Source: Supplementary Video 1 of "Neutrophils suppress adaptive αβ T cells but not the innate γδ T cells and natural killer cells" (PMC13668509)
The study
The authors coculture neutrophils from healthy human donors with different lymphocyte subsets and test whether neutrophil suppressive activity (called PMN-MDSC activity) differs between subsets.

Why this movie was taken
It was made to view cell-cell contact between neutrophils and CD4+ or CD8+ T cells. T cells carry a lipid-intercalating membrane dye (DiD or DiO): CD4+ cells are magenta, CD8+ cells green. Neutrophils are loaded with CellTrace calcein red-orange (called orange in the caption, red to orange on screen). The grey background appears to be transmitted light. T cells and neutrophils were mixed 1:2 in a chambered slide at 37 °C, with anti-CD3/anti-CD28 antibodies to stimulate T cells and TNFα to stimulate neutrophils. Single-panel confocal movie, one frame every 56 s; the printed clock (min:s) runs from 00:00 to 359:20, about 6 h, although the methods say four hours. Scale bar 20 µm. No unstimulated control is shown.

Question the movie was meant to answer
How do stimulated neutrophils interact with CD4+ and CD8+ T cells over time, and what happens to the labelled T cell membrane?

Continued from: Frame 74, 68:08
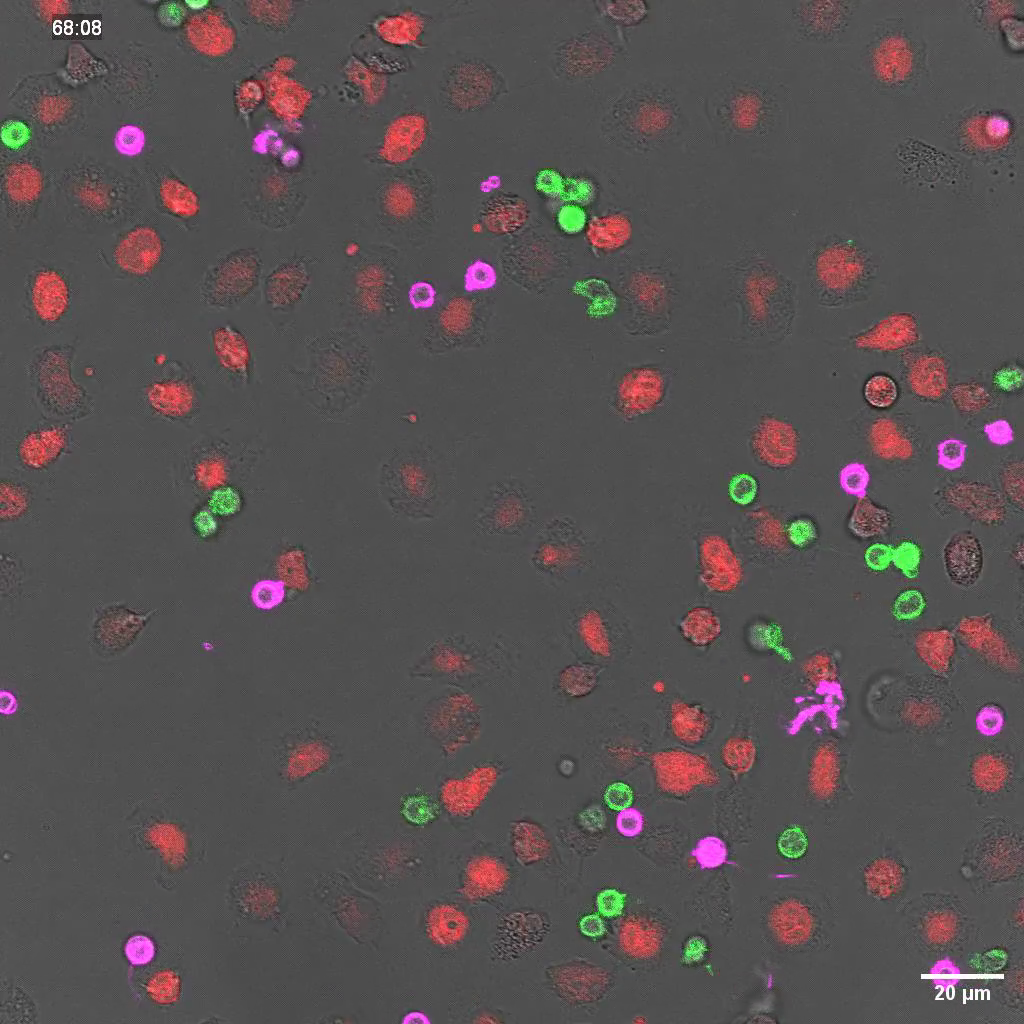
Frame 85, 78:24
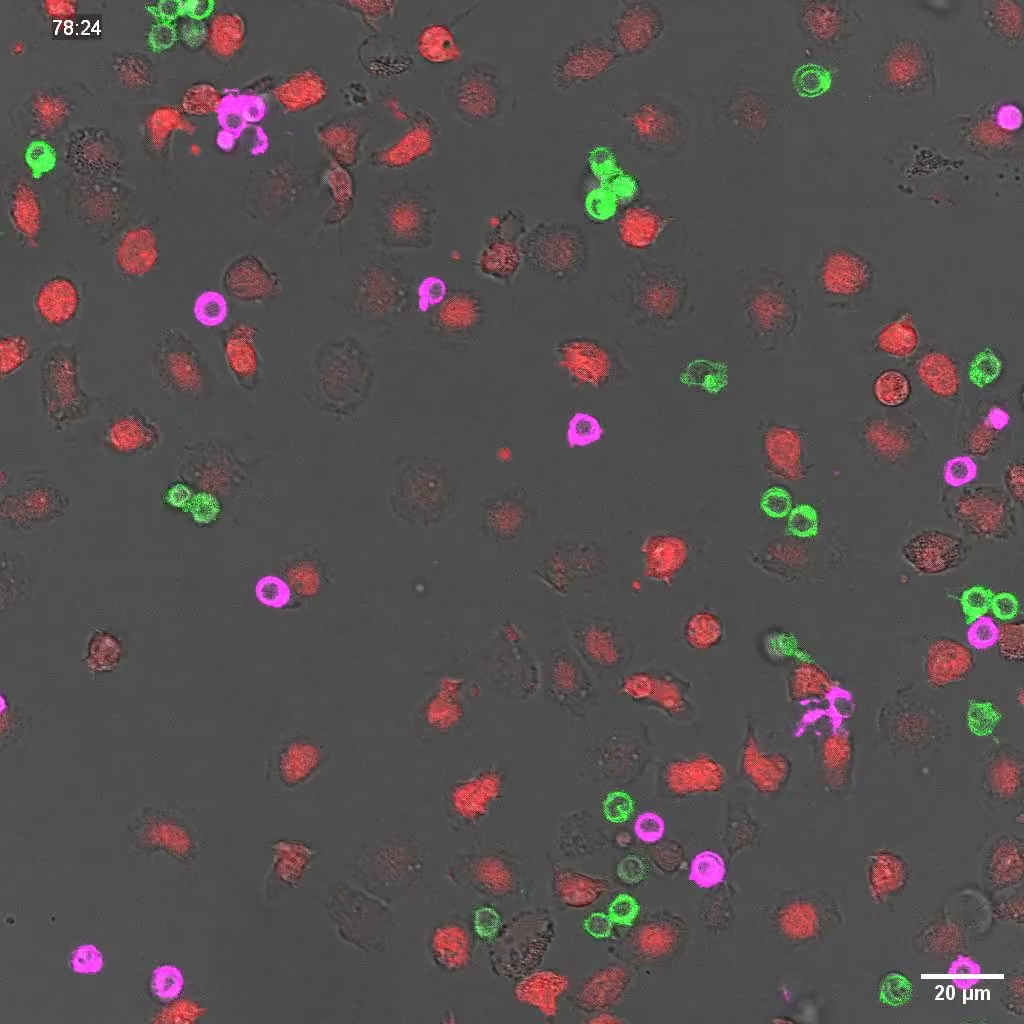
T cells of both subsets are now travelling as far without neutrophils as with one, so drift rather than towing probably carries most of them. The CD4+ cell with the neutrophil partner moved nearly 50 µm and touched a CD8+ pair by about 76:32. Yet two CD4+ cells without an obvious neutrophil partner moved about 45 µm in a similar direction, and a CD8+ cell about 30 µm. Adhesion keeps the neutrophil and T cell together during this. Other T cells barely moved, including one CD4+ cell beside a neutrophil, so anchoring varies. Neutrophil sheets are meanwhile narrowing, which may loosen some of the cells resting on them.

The near-stationary group includes a CD4+ cell that formed a DiD-rich lobe by 71:52 and still has it, resembling a uropod or bleb. Two CD8+ cells met and remained paired, with a fine DiO tether visible nearby around 74:40.

The upper CD4+ cluster again shows several bright rings, so its frayed look was at least partly focus. Neutrophils now flank the branched CD4+ remnant without clear removal. The uptake candidate lies toward its neutrophil's edge, favouring surface attachment over engulfment.

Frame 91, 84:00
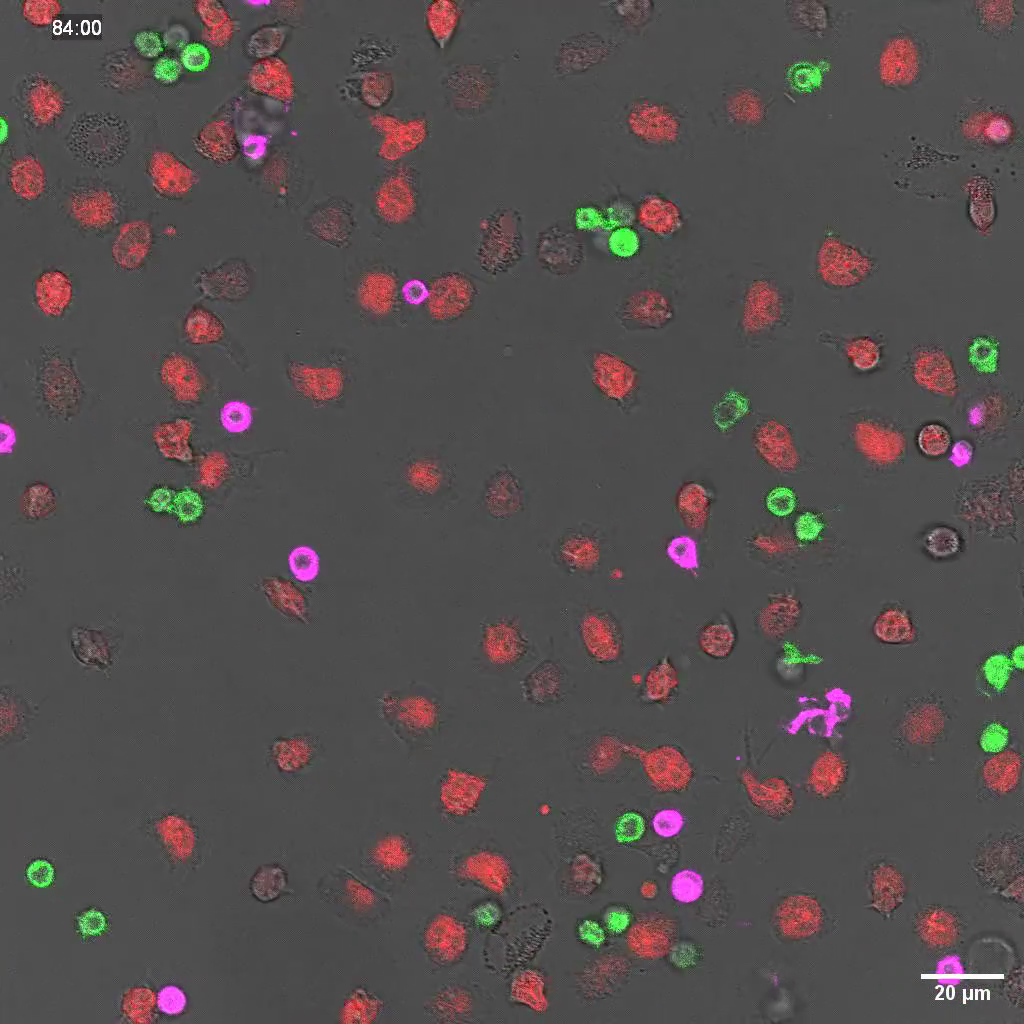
Neutrophils have drawn their sheets back in. Cells that carried broad, thin skirts at 40-52 min have narrowed step by step and are now mostly compact, with calcein filling the cell. Contraction or loss of integrin adhesion would do this, and it again exposes less neutrophil surface to T cells.

Next to the branched CD4+ remnant, a neutrophil that had been wedged there leaves, exposing a flat, forked DiO patch beside a blurred, rounded body. This CD8+ cell has looked much the same, with a forked foot and a raised body, since about 22 min, so it is probably one tilted or half-lifted cell held by an adhesive foot. The DiD remnant keeps its branches, so those neutrophils have not visibly cleared it.

CD4+ cells travel without lasting neutrophil contact: one covers nearly 40 µm steadily, meeting a neutrophil only late. A CD8+ cell at the border slips about 7 µm the other way before leaving view, so movement is not perfectly uniform. The supposed towed CD4+ cell leaves view.

Most of the upper CD4+ cluster loses its sharp DiD outline near crowded neutrophils, but the blurred bodies remain, favouring lifting from focus over removal. The uptake candidate is again centred on its neutrophil, so its earlier edge position was weak evidence against engulfment.

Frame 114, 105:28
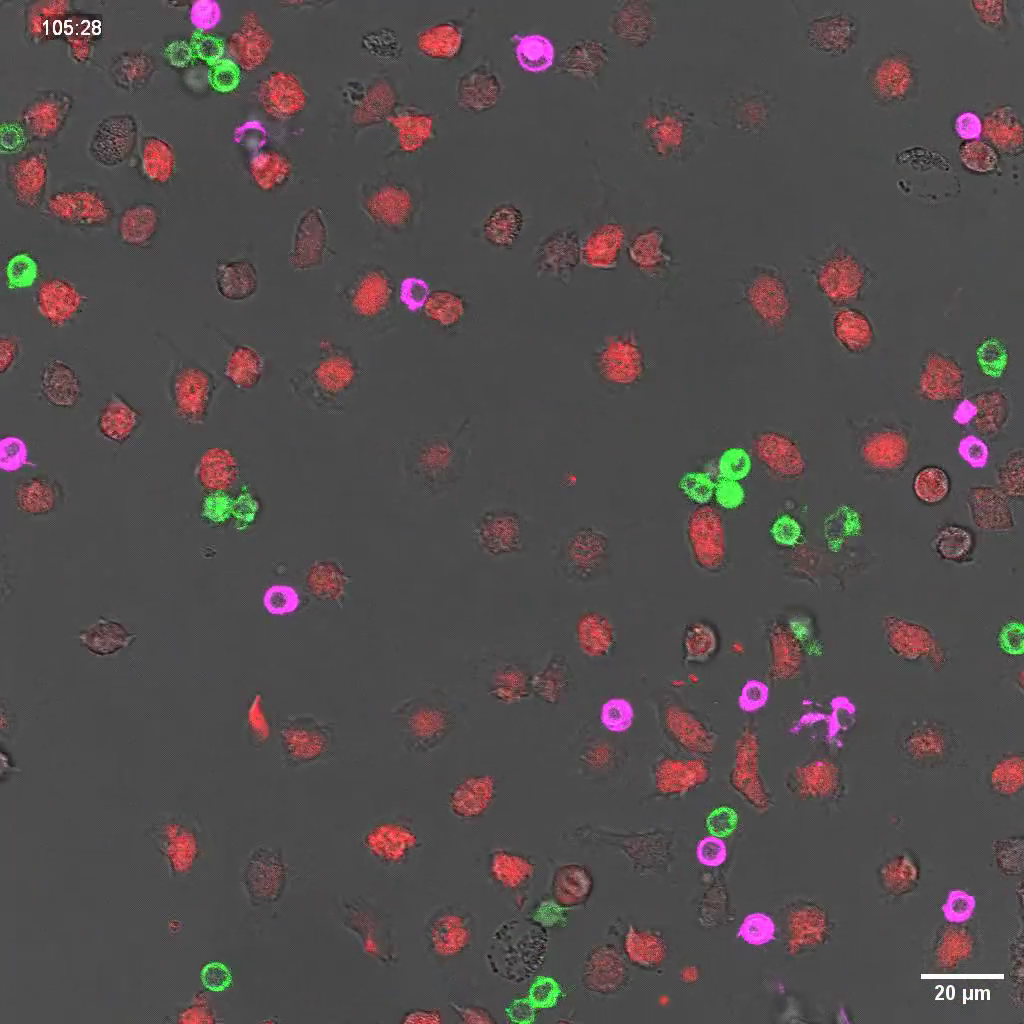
T cells now travel far with no neutrophil partner, so towing cannot be their main transport. One isolated CD4+ cell covered nearly 120 µm, within the speed range known for crawling T cells, while another nearby shifted only about 10 µm. Almost all movers share a direction, so gentle drift probably moves loosely held cells. A flattened, shape-changing CD8+ cell also advanced about 40 µm along that direction; its shape changes suggest crawling, but drift could still help.

CD8+ contacts differ in strength. A small cluster moved over 60 µm intact, fastest after 95 min, probably held by homotypic adhesion (LFA-1–ICAM-1 in other work), whereas a CD8+ pair separated by 91 min.

The uptake candidate now lies mostly beside its neutrophils, bright and rounded, so a whole CD4+ cell in surface contact fits better than engulfment. The forked DiO patch faded, returned and shifted with its blurred body, which supports one tilted cell. The branched DiD remnant persists despite repeated neutrophil visits, although a small DiD speck lies over the visiting neutrophil at about 104-105 min, as attached debris or a possible fragment taken up.

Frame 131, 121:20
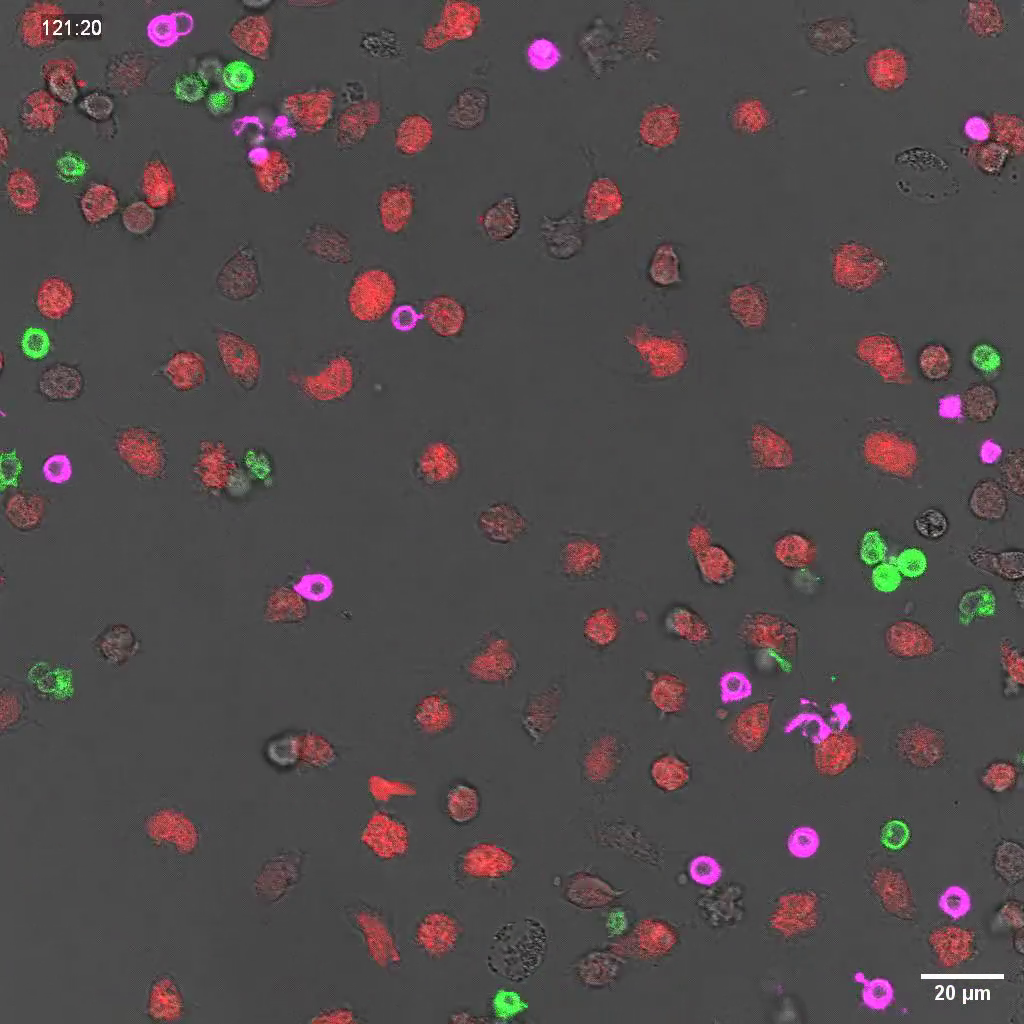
T cell contacts are proving reversible, and release from anchors probably governs when cells travel. One CD4+ cell stayed put until about 116 min, then moved over 30 µm and now carries a DiD knob at its rear, either a uropod or a stretched former anchor. A CD8+ cell left its CD4+ partner and covered about 40 µm while that partner barely moved. The movers still share a direction, so drift may act once adhesion loosens.

The CD8+ cluster moved nearly 50 µm as a trio. A single CD8+ cell joined it by 108 min and was left behind by 118 min, when it was a blurred body beside a neutrophil. That neutrophil may have wedged beneath and lifted it, so its faint DiO is not evidence of membrane loss.

Another neutrophil has stayed against a CD4+ cell for about 10 min, with the T cell's membrane now drawn toward it but not visibly severed. The branched DiD remnant persists under renewed neutrophil contact, arguing against rapid clearance. Small DiD specks did appear over or at the edge of the visiting neutrophil at 111 and 113 min, so it may pick up debris, but specks on the glass beneath it would look the same.

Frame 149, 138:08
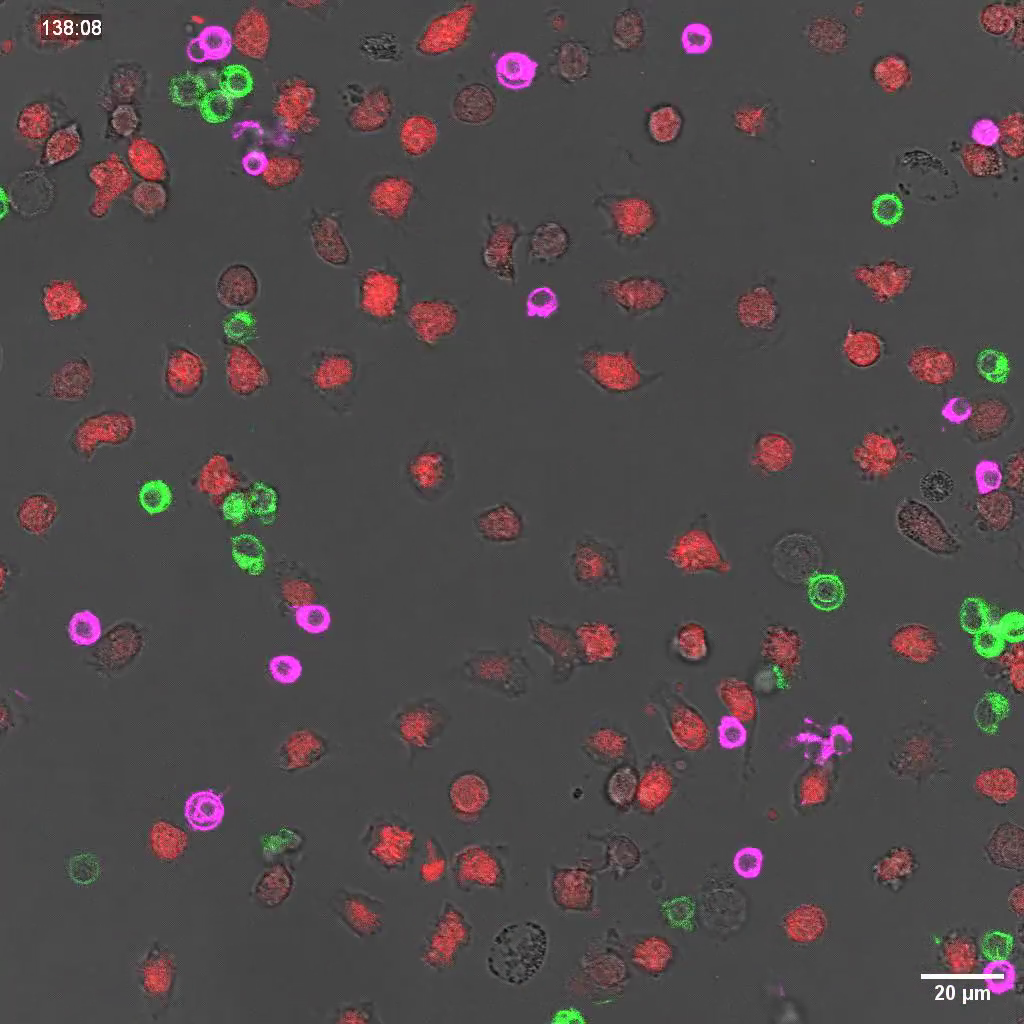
Some neutrophils are now dying by losing membrane integrity. One neutrophil, still calcein-positive at 124 min beside a CD8+ cell, dimmed at 125 min, was a pale, rounded, nearly dye-free body by 127 min and then swelled. A second, already calcein-poor, has rounded and swollen, and another pale body lies near the upper clusters. Neither thinning nor focus explains this well; lytic death, perhaps necroptotic or NET-forming, fits better, though no DNA dye tests it. TNFα and adhesion-receptor ligation can both trigger neutrophil necroptosis in other work (PMC5833577). The CD8+ cell beside the first neutrophil already showed two concentric DiO rings at 123 min, so dye has probably reached membrane around its nucleus; whether that cell is injured is unclear.

T cells mostly keep their outline after contact. A CD4+ cell left its neutrophil after about 132 min and moved roughly 30 µm with its outline intact, while another stays in contact. One CD4+ cell covered over 70 µm with the common drift.

A neutrophil overlaps the branched DiD remnant at 132 and 136 min and leaves again; the branches persist. A small DiD speck repeatedly sits at that neutrophil's edge from 128 to 138 min, a possible but unproven transfer.

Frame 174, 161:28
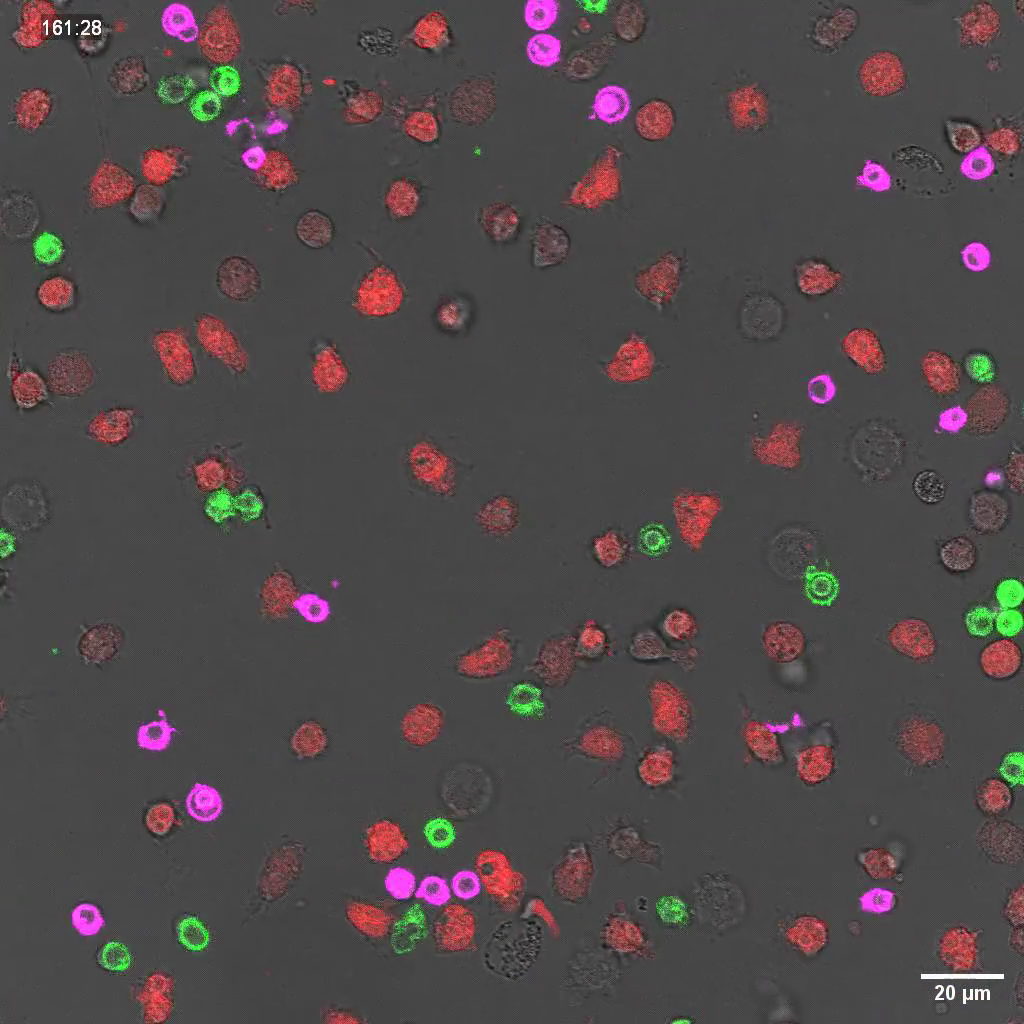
Neutrophil death is spreading. The smooth, rounded neutrophil near the lower CD4+ cells kept its calcein at 138 min, but was a pale, dye-free body by 142 min. Several more pale bodies have since appeared, some far from T cells. Such abrupt calcein loss after rounding fits membrane rupture, probably driven by sustained TNFα activation; without a DNA dye, NET release remains a guess.

Much of the branched DiD remnant has gone from view: it still had its branches at 154 min, was bar-like by 158 min and is now two small pieces between neutrophils. A blurred body lies beside it and neighbouring cells also lift, so loss of focus or partial detachment explains this at least as well as neutrophil removal, and I see no matching DiD inside the neutrophils.

One CD4+ cell has stayed with its neutrophil, pivoting around it, for about 50 min with its outline intact, so durable adhesion need not strip membrane; the nearby DiD fleck is probably shed. Three CD4+ cells and a CD8+ cell, which travelled about 105 µm, gathered beside neutrophils and a flattened CD8+ cell, through shared attraction or drift and capture.

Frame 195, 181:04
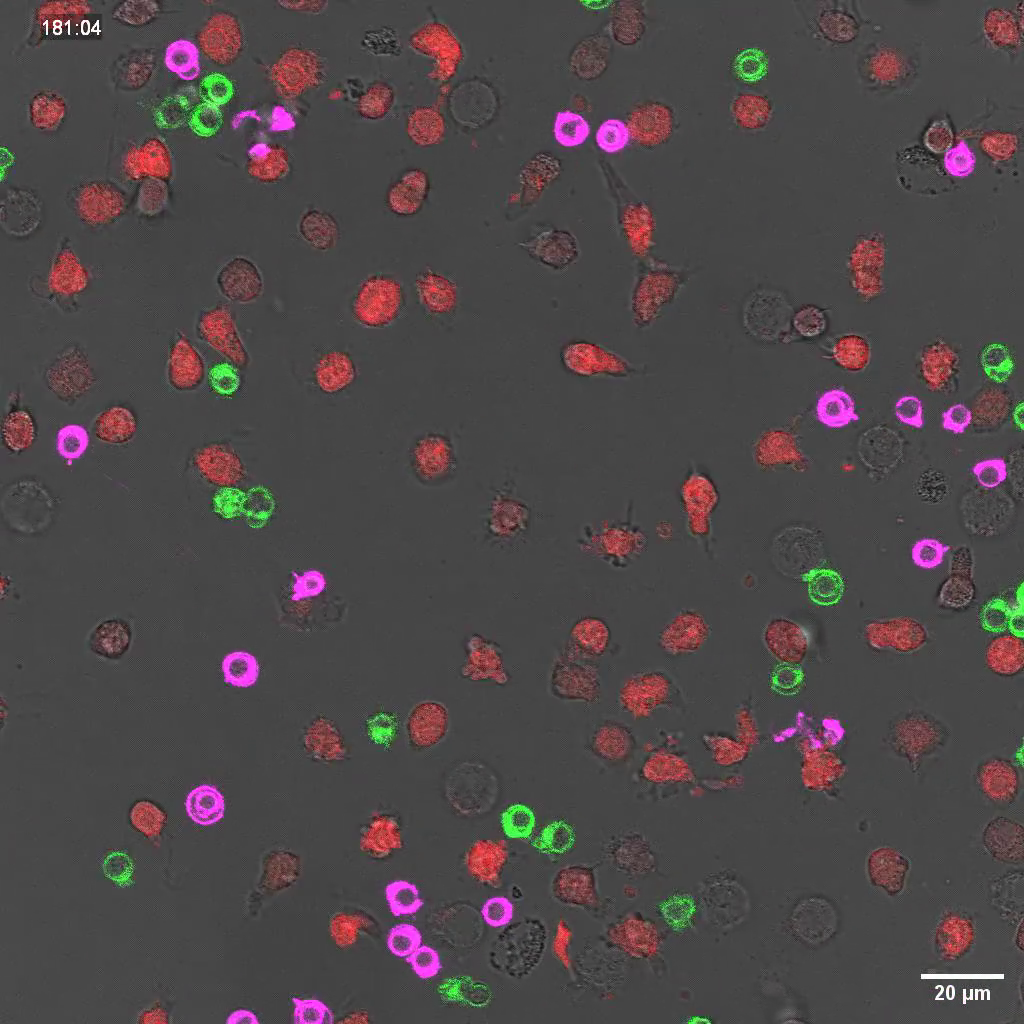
T cell travel now looks like release, drift and recapture. T cells of both subsets, most of them rounded, moved in a similar direction: one CD4+ cell covered about 90 µm, mostly after 164 min, brushing a calcein-positive neutrophil near 177 min and leaving with its DiD outline intact. Another travelled about 70 µm, then stopped against the lower CD4+ group, and two CD8+ cells settled beside neutrophils. Adhesion probably arrests loosely held cells, though crawling may add to their movement.

The pivoting CD4+ cell remains with its now thin, dim neutrophil and bears a DiD-rich lobe facing it, but no bite is visible. A different neutrophil is pulling away from a CD4+ pair with a roughly 15 µm tail, without DiD visibly following.

The branched DiD remnant shows its branches again, so focus or lifting had hidden them and neutrophils have not removed it. In the upper cluster, a neutrophil remains pressed against a bright CD4+ profile, as it has for over an hour. More pale, calcein-free bodies show that neutrophil death continues, including beside the lower CD4+ cells.

